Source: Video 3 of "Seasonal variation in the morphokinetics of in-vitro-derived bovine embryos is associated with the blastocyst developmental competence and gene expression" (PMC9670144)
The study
The authors collect cow oocytes from slaughterhouse ovaries in the cold and hot seasons, mature and fertilise them in vitro, and follow each embryo individually in a time-lapse incubator. They compare division timing, morphology and the pattern of the first cleavage, and relate these to blastocyst formation and gene expression.

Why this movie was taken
It is a representative example of one of the first-cleavage patterns used to classify embryos. It shows one putative zygote in one well of a culture dish (CultureCoin, Miri Time-Lapse incubator, 38.5 °C). Transmitted red light (635 nm), ×20 objective, NA 0.35; no fluorescent markers or stains, so grey levels are not a reporter signal. Single panel. The incubator images every 5 min in seven focal planes; which plane is shown is not stated. The printed clock runs from 22.3 h to 38.4 h; the paper counts time from fertilisation, but does not say so for this clock. No scale bar; season and bull are not given for this embryo.

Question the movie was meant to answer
How does this zygote carry out its first cleavage: when does it divide, and what are the number and relative sizes of the resulting cells?

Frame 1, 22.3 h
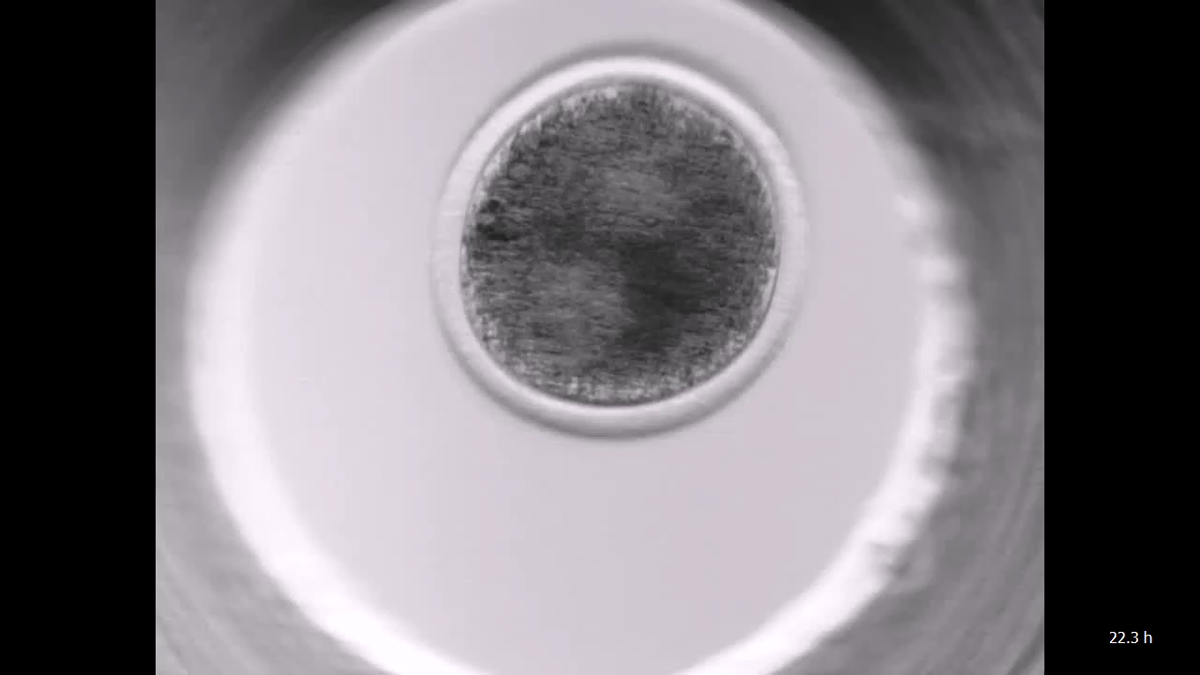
A bovine putative zygote sits alone in its well, still one undivided cell at 22.3 h. Around it is the zona pellucida, the clear glycoprotein shell that will hold the daughter cells together after cleavage. The cumulus cells that fed the oocyte are gone. The cytoplasm looks dark and granular because cow eggs are packed with lipid droplets, which scatter light and normally hide the pronuclei.

In a normally fertilised cow egg, the maternal and paternal pronuclei replicate their DNA and move together. After the envelopes break down, a separate spindle forms around each parental genome; the two then align, and the sperm's centrosomes are only loosely attached to them (PMC8563290). An actomyosin ring cuts the cell in two. Maternal stores drive this, since major embryonic transcription starts around the 8-cell stage. Aligned spindles should give two similar blastomeres; unaligned spindles, extra poles or a misplaced furrow can give three or more cells, or unequal ones. The movie tests which occurs here, and when.

For now the zygote is probably in late interphase or approaching mitosis. Its outline is round, no furrow indents it, and it nearly fills the zona, leaving a very thin perivitelline space. Paler cytoplasmic patches suggest unevenly distributed lipid and organelles, but I cannot identify pronuclei or a definite polar body, so fertilisation itself remains presumed.

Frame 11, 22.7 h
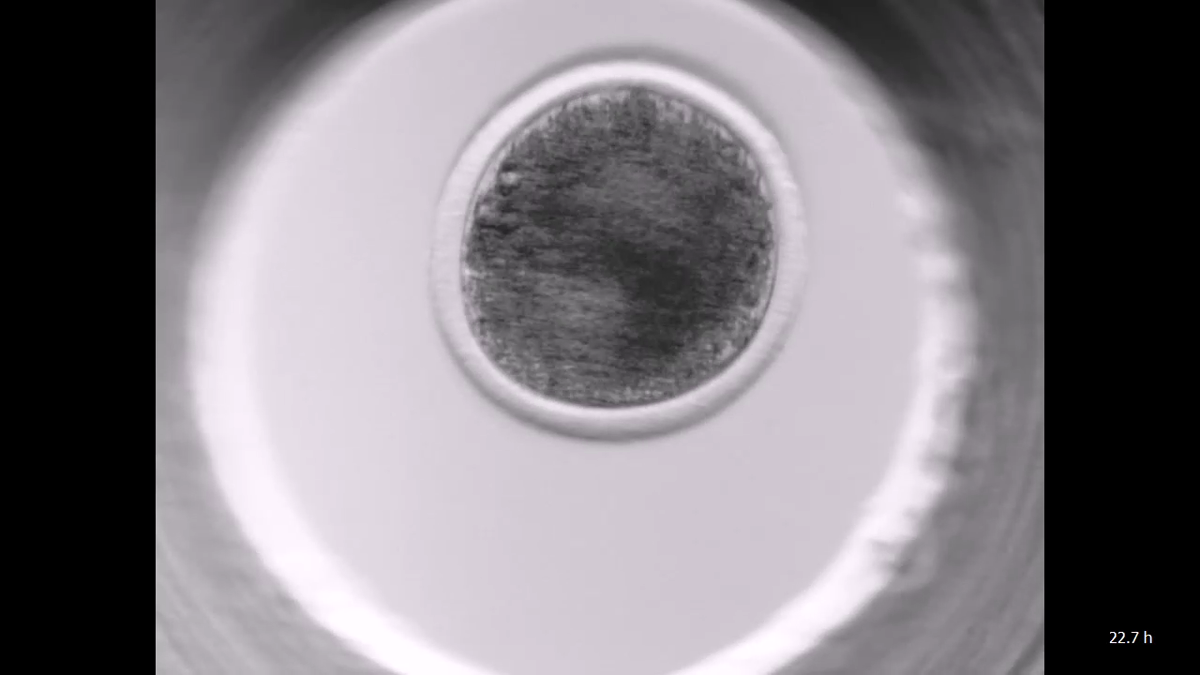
The zygote stays undivided through these 24 minutes, with no furrow or elongation to show that cytokinesis has begun. Its cytoplasm keeps the same broad organisation: two paler regions persist on either side of a darker, organelle-rich zone, although their borders are a little softer by 22.7 h. That persistence makes them more likely to be real differences in lipid and organelle packing than momentary fluctuations. They could overlie pronuclei or a forming spindle, but no nuclear edge is visible to decide.

The fine granules around them rearrange from image to image, as expected if cytoskeletal motors and cytoplasmic flow keep stirring the contents, though changes in focus would contribute. A small refractile body becomes clear at the cell margin from about 22.5 h and remains there; it is probably a vesicle, lipid droplet or small surface bleb, and is too small and indistinct to call a polar body. Nothing yet indicates where the cell will divide.

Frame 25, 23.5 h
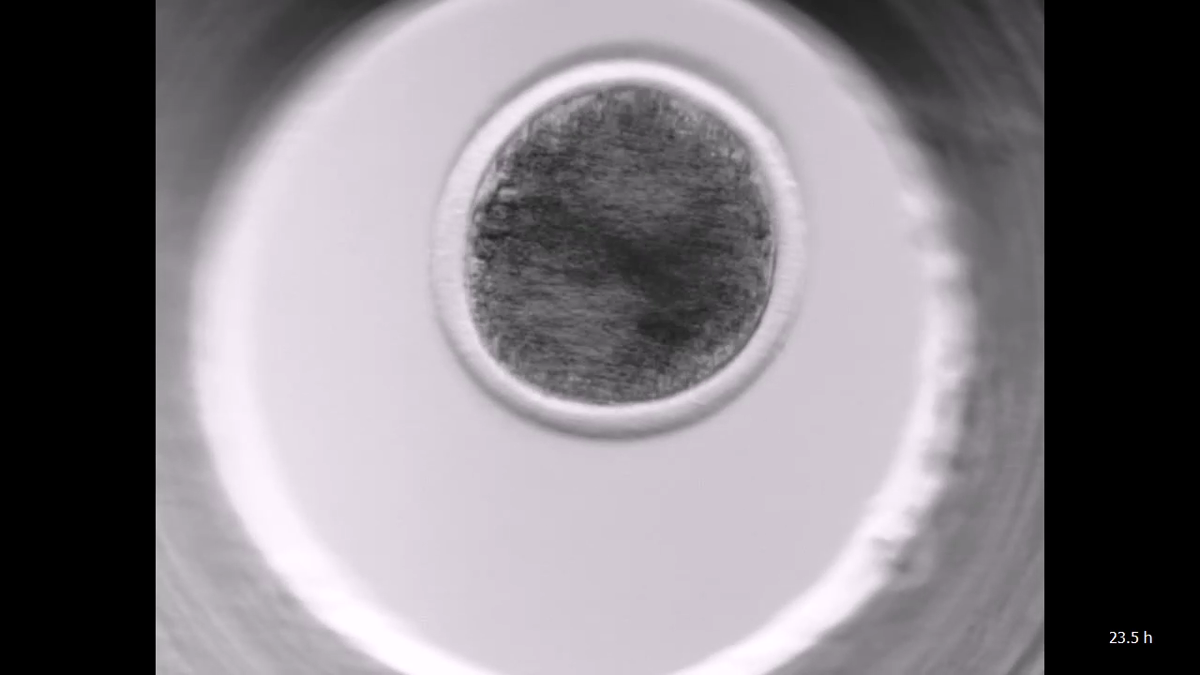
The zygote is still one cell at 23.5 h, but its surface is no longer as quiet as before. From about 23.3 h the margin pulls slightly away from the zona in places and looks flattened or faintly scalloped, most clearly on the two upper flanks, where the outline was almost evenly round at 22.7 h. The cortical actomyosin network may be changing its tension, as happens in other eggs around mitotic entry, but a slight roll of the cell or a focus shift could also do this. No paired indentation marks a furrow.

Inside, the two paler regions persist, and the organelle-rich cytoplasm between them now reads as a narrower oblique band with a dense clump at one end. Microtubules may be gathering lipid and organelles there, around pronuclei or an early spindle; neither is visible. The paler regions have now lasted over an hour, so they are stable organisation, though not yet a predictor of the division plane.

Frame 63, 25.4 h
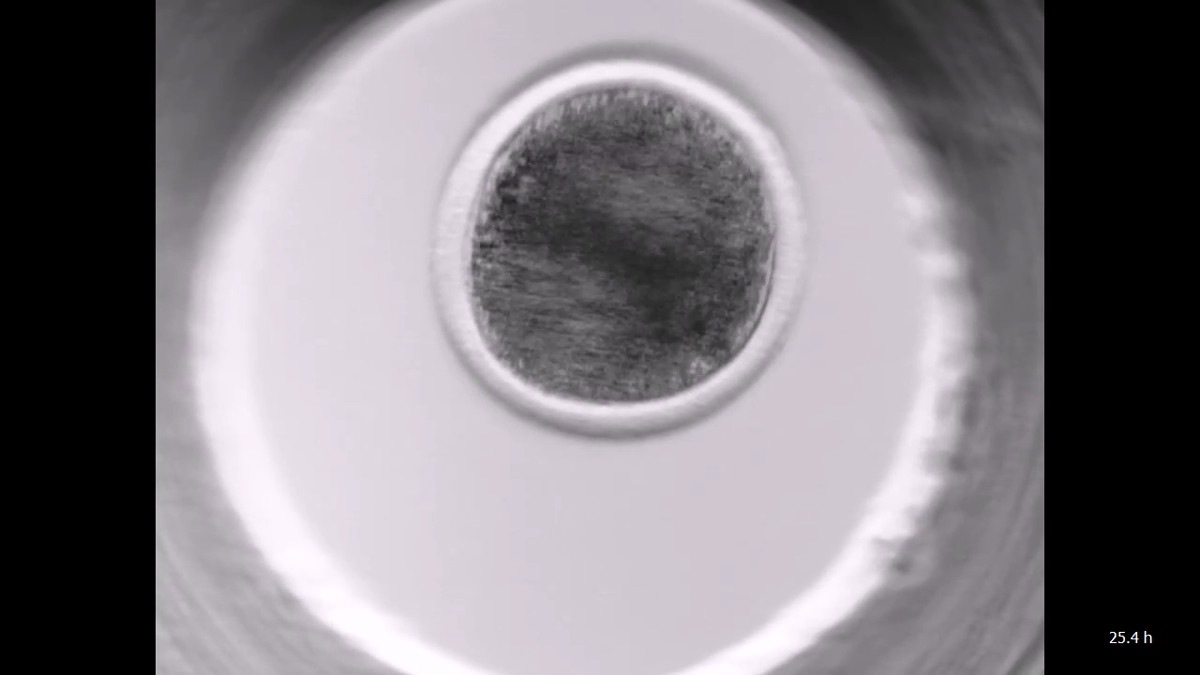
The zygote remains a single cell at 25.4 h, with no paired indentation or elongation, so it is still in late interphase or in mitosis before cytokinesis. It has drawn in slightly: its cross-section falls by about 3% between 23.5 and 25.4 h while the zona keeps its size. The gap along the flattened upper flank therefore deepens slowly. Water loss or a rise in cortical tension could do this, and a small roll of the cell could contribute.

The cytoplasm is also being redistributed slowly. The dense clump at one end of the oblique band stays nearly as dark until about 24.5 h and fades only slightly after that, while the band lengthens toward the opposite, flattened flank and the paler regions on either side persist. Motor-driven transport along microtubules probably carries the lipid and organelles, although a shift in the focal plane could also alter the band.

The small refractile bodies at the flattened margin change from image to image, more like vesicles or minor cortical blebs than a polar body. Two hours of uneven surface without a furrow weakens my suggestion that the change at 23.3 h marked mitotic entry. The division plane remains undeclared.

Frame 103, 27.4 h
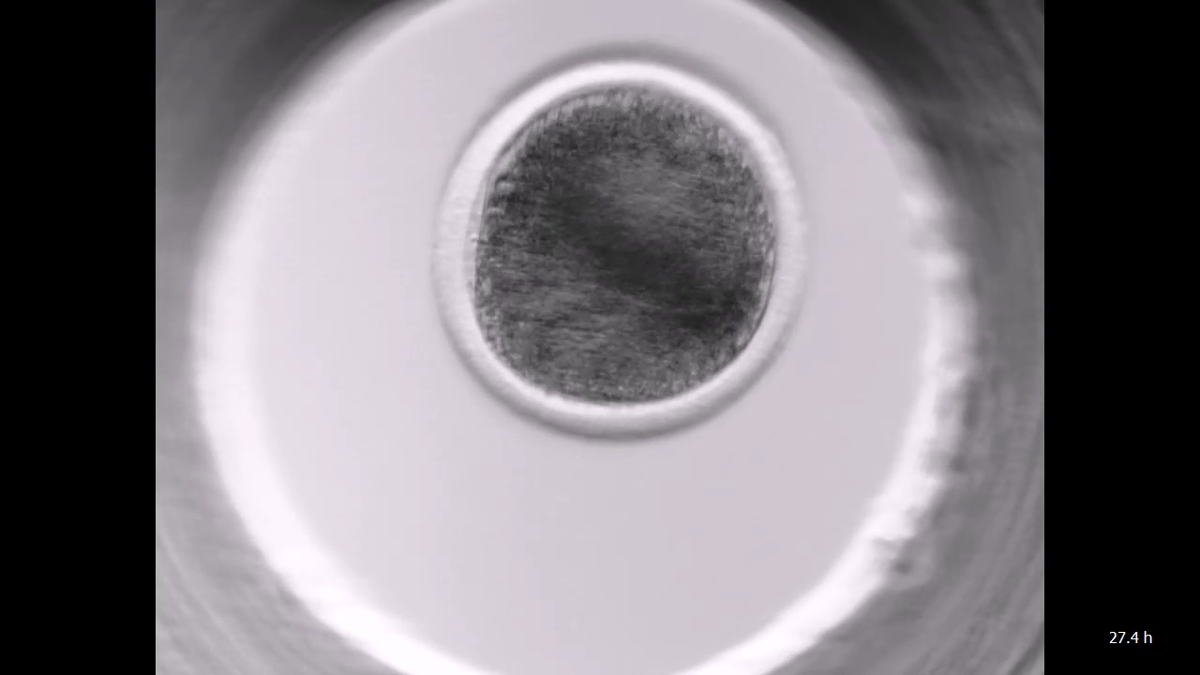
The zygote is still one cell at 27.4 h, but its cytoplasm becomes more strongly partitioned. From about 26 h the organelle-rich band draws into a continuous oblique belt across most of the cell, and by 27.0 h its lower end includes a dense patch close to the cortex, which is still dense at 27.4 h. The paler region above the belt now looks like a compact oval. The band has lengthened steadily since 23.5 h, so lipid and organelles seem to be sorted into it over hours rather than gathered and released in cycles.

Microtubule motors could produce this by packing organelles around a zone they are excluded from, such as joined pronuclei or a spindle. I see no nuclear edge, so the pale oval may equally be lipid-poor cytoplasm.

The flattened upper flank and its narrow gap persist, with small refractile bodies still changing there. With no furrow or elongation, cytokinesis has not begun, and the belt need not mark the future division plane.

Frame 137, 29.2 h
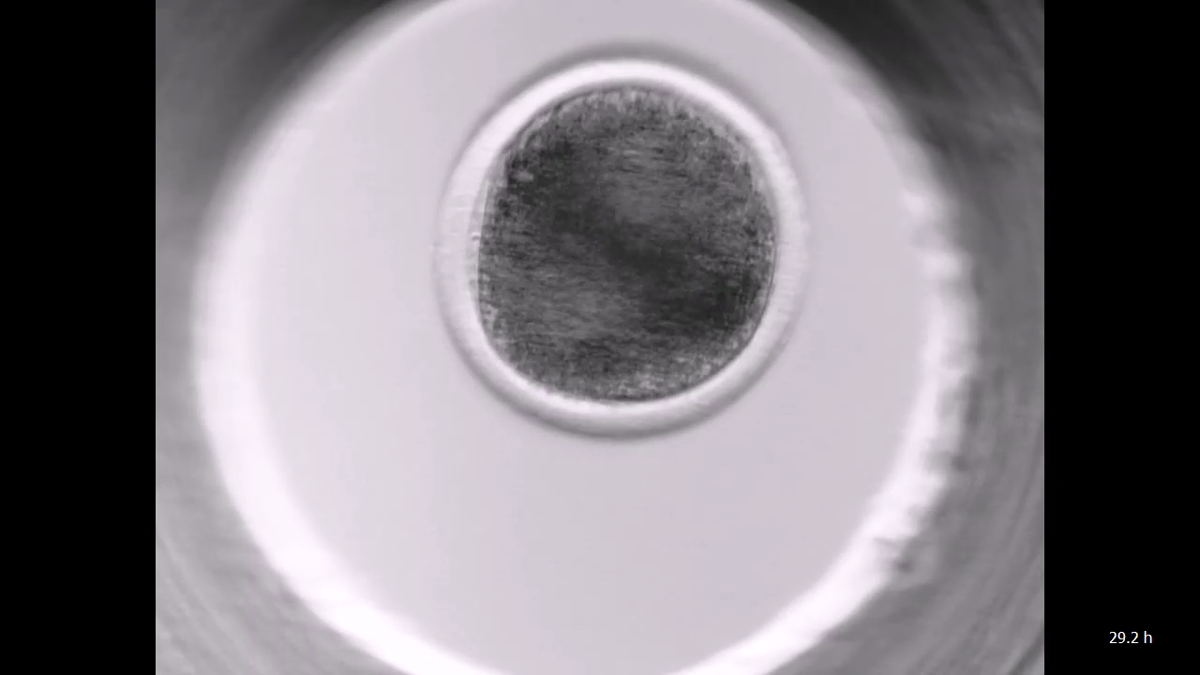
The zygote is still a single cell at 29.2 h, but its organelle-rich belt now runs from cortex to cortex. Between about 28.4 and 29.0 h dense cytoplasm builds up gradually beneath the flattened upper flank, next to the refractile bodies, and it remains there. The patch at the opposite end is densest around 28.6–29.0 h and then eases only slightly. Lipid and organelles are probably being carried or held near the cortex at both ends, by microtubule motors or cortical actin, though a slow roll of the cell could bring such material into view.

The refractile bodies beside the new patch are now more conspicuous and lie at or just inside the margin, so they may be vesicles, lipid droplets or small blebs. The gap along that side widens slightly, suggesting modest cortical retraction or a small shift in cell position. The pale oval persists but has a less distinct border, still without a nuclear edge. No furrow or elongation has appeared, so the onset of mitosis remains unresolved.

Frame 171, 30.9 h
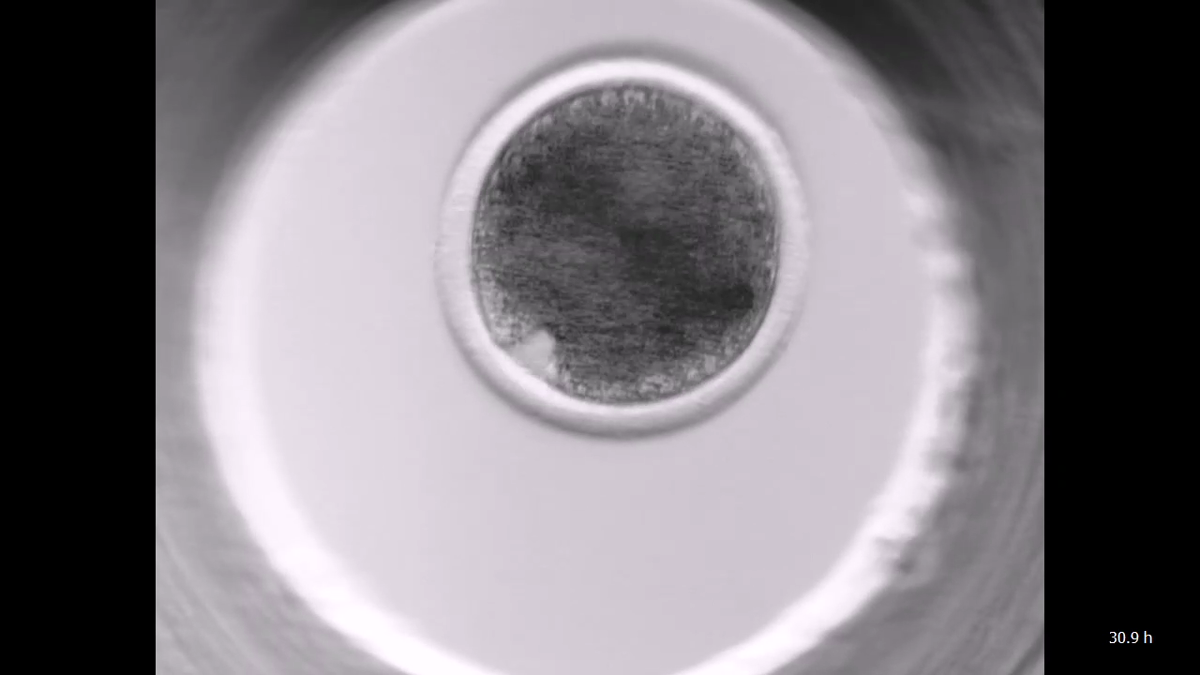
The zygote has probably begun cytokinesis. Its outline breaks first as a small step at 30.8 h, and by 30.9 h a deep, clear notch opens there, where the margin was still smooth at 30.7 h. It lies on the flank of the organelle-rich belt, roughly midway between its two ends, so a furrow deepening from here would cut across the belt. The belt may therefore lie along a spindle axis, with organelles gathered toward the two poles and the actomyosin ring contracting between them. No matching indentation is visible opposite, so ingression may be one-sided at first; a clear, organelle-free bleb or a fragment at the surface could look similar.

As the notch opens, the flattened flank rounds out and its gap nearly closes, which fits a rise in cortical tension or pressure during division, or a small roll of the cell. The refractile bodies there protruded at the margin at 30.0 h, which suits surface blebs, and fade afterwards. The number and sizes of daughters cannot yet be read.

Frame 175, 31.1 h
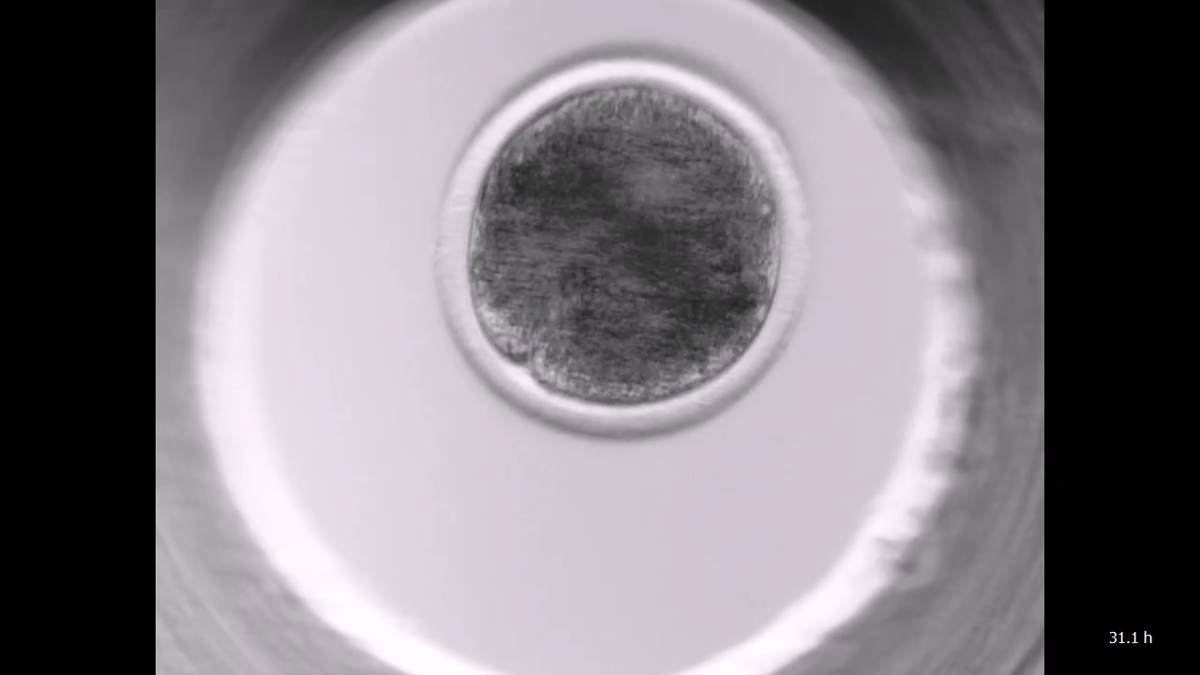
The zygote is probably still in cytokinesis, but the gap it opened at 30.9 h has almost closed within about 10 minutes. Around 31.0 h a pale, granular lobe of cytoplasm with a smooth, curved edge bulges into the gap from one side. By 31.1 h the two lips nearly touch, leaving a narrow cleft and a small dimple at the surface. Two facing membranes around a clear space fit an invagination better than the organelle-free bleb I considered earlier.

The closure may mean that the furrow's walls are pressing together while ingression continues inward or outside this plane. Pressure from contracting cortex elsewhere could push cytoplasm into the lobe. A faint dark streak inward from the cleft could trace the apposed membranes, but it may only be organelles. The furrow could equally be regressing, as unstable furrows do in some eggs. The belt persists, the opposite margin stays smooth, and no separate blastomeres can be counted.

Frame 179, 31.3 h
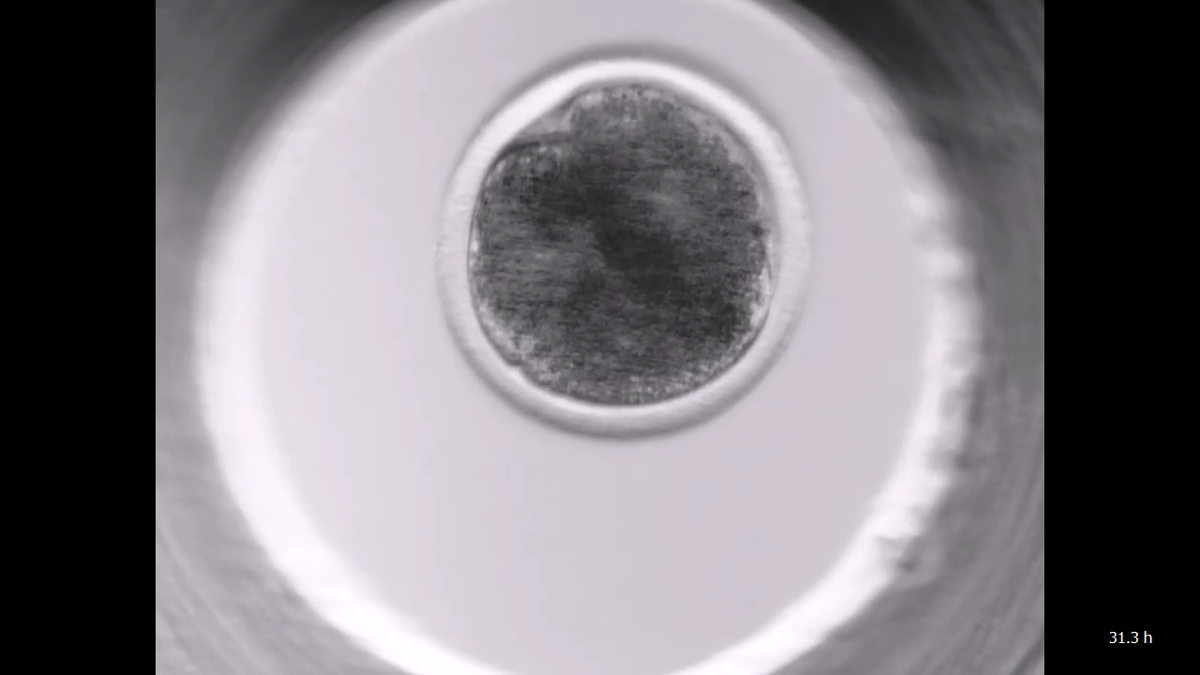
The zygote's cortex opens a second indentation as the first closes at the surface, so more than one site is contracting. At 31.2 h a small step breaks the formerly flattened upper flank, and by 31.3 h it is a wide, clear wedge between a steep lip and a rounded shoulder of cytoplasm. The first cleft, about a quarter-turn away, shrinks to a shallow dimple. Yet at 31.2 h a sharp, curved edge appears deep in the cell between the paler cytoplasm on that side and the belt, and is gone by 31.3 h. It may be furrow membrane passing through focus inside the cell, so the first furrow could have sealed at the surface and gone inward; regression cannot be excluded.

The new notch lies near one end of the organelle-rich belt. This weakens my suggestion that the belt follows a spindle axis: it could instead lie in a division plane, with the paler regions as aster-filled cytoplasm on either side. The flank opposite the new notch also pulls away from the zona and kinks, so cortical contraction is probably widespread. Competing furrows from misaligned or multipolar spindles, or unstable ruffling before one furrow settles, would both fit. No blastomeres are separate yet.

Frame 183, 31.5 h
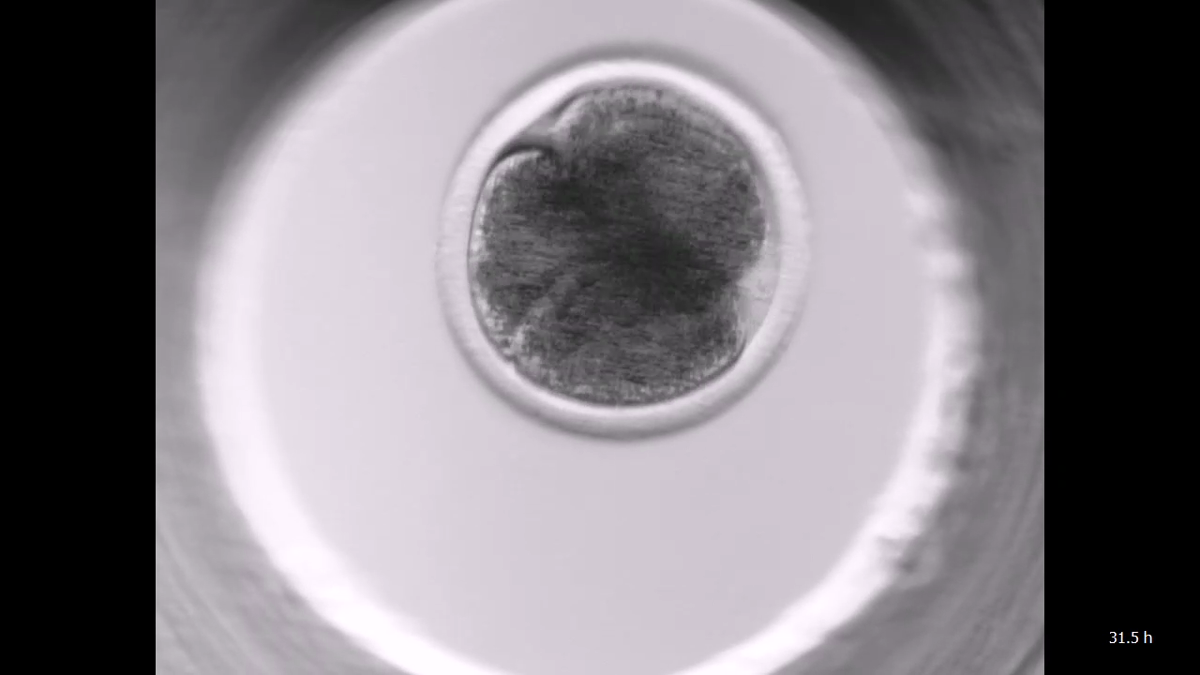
The zygote is now furrowing at three sites, which points to a first cleavage into three cells rather than two. A new notch opens on the flank opposite the upper one by 31.4 h and widens by 31.5 h, with faint clear material in it that may be a bleb. The upper notch deepens beneath a curled lip. From the first dimple, a pale line now runs inward toward the centre, probably the apposed membranes of a furrow. The first furrow had therefore probably closed up at the surface while continuing inward, which argues against regression.

The two notches sit near the ends of the organelle-rich belt and the pale line approaches its middle, so the belt more likely marks division planes than a spindle axis. A tripolar spindle, for instance from extra centrosomes, would place furrows between three asters. Two parental spindles that failed to align are another candidate: in a live cow zygote, distant dual spindles led to several furrows (PMC8563290). No spindle is visible here. The three lobes still appear joined centrally, and the one between the first furrow and the upper notch looks smallest.

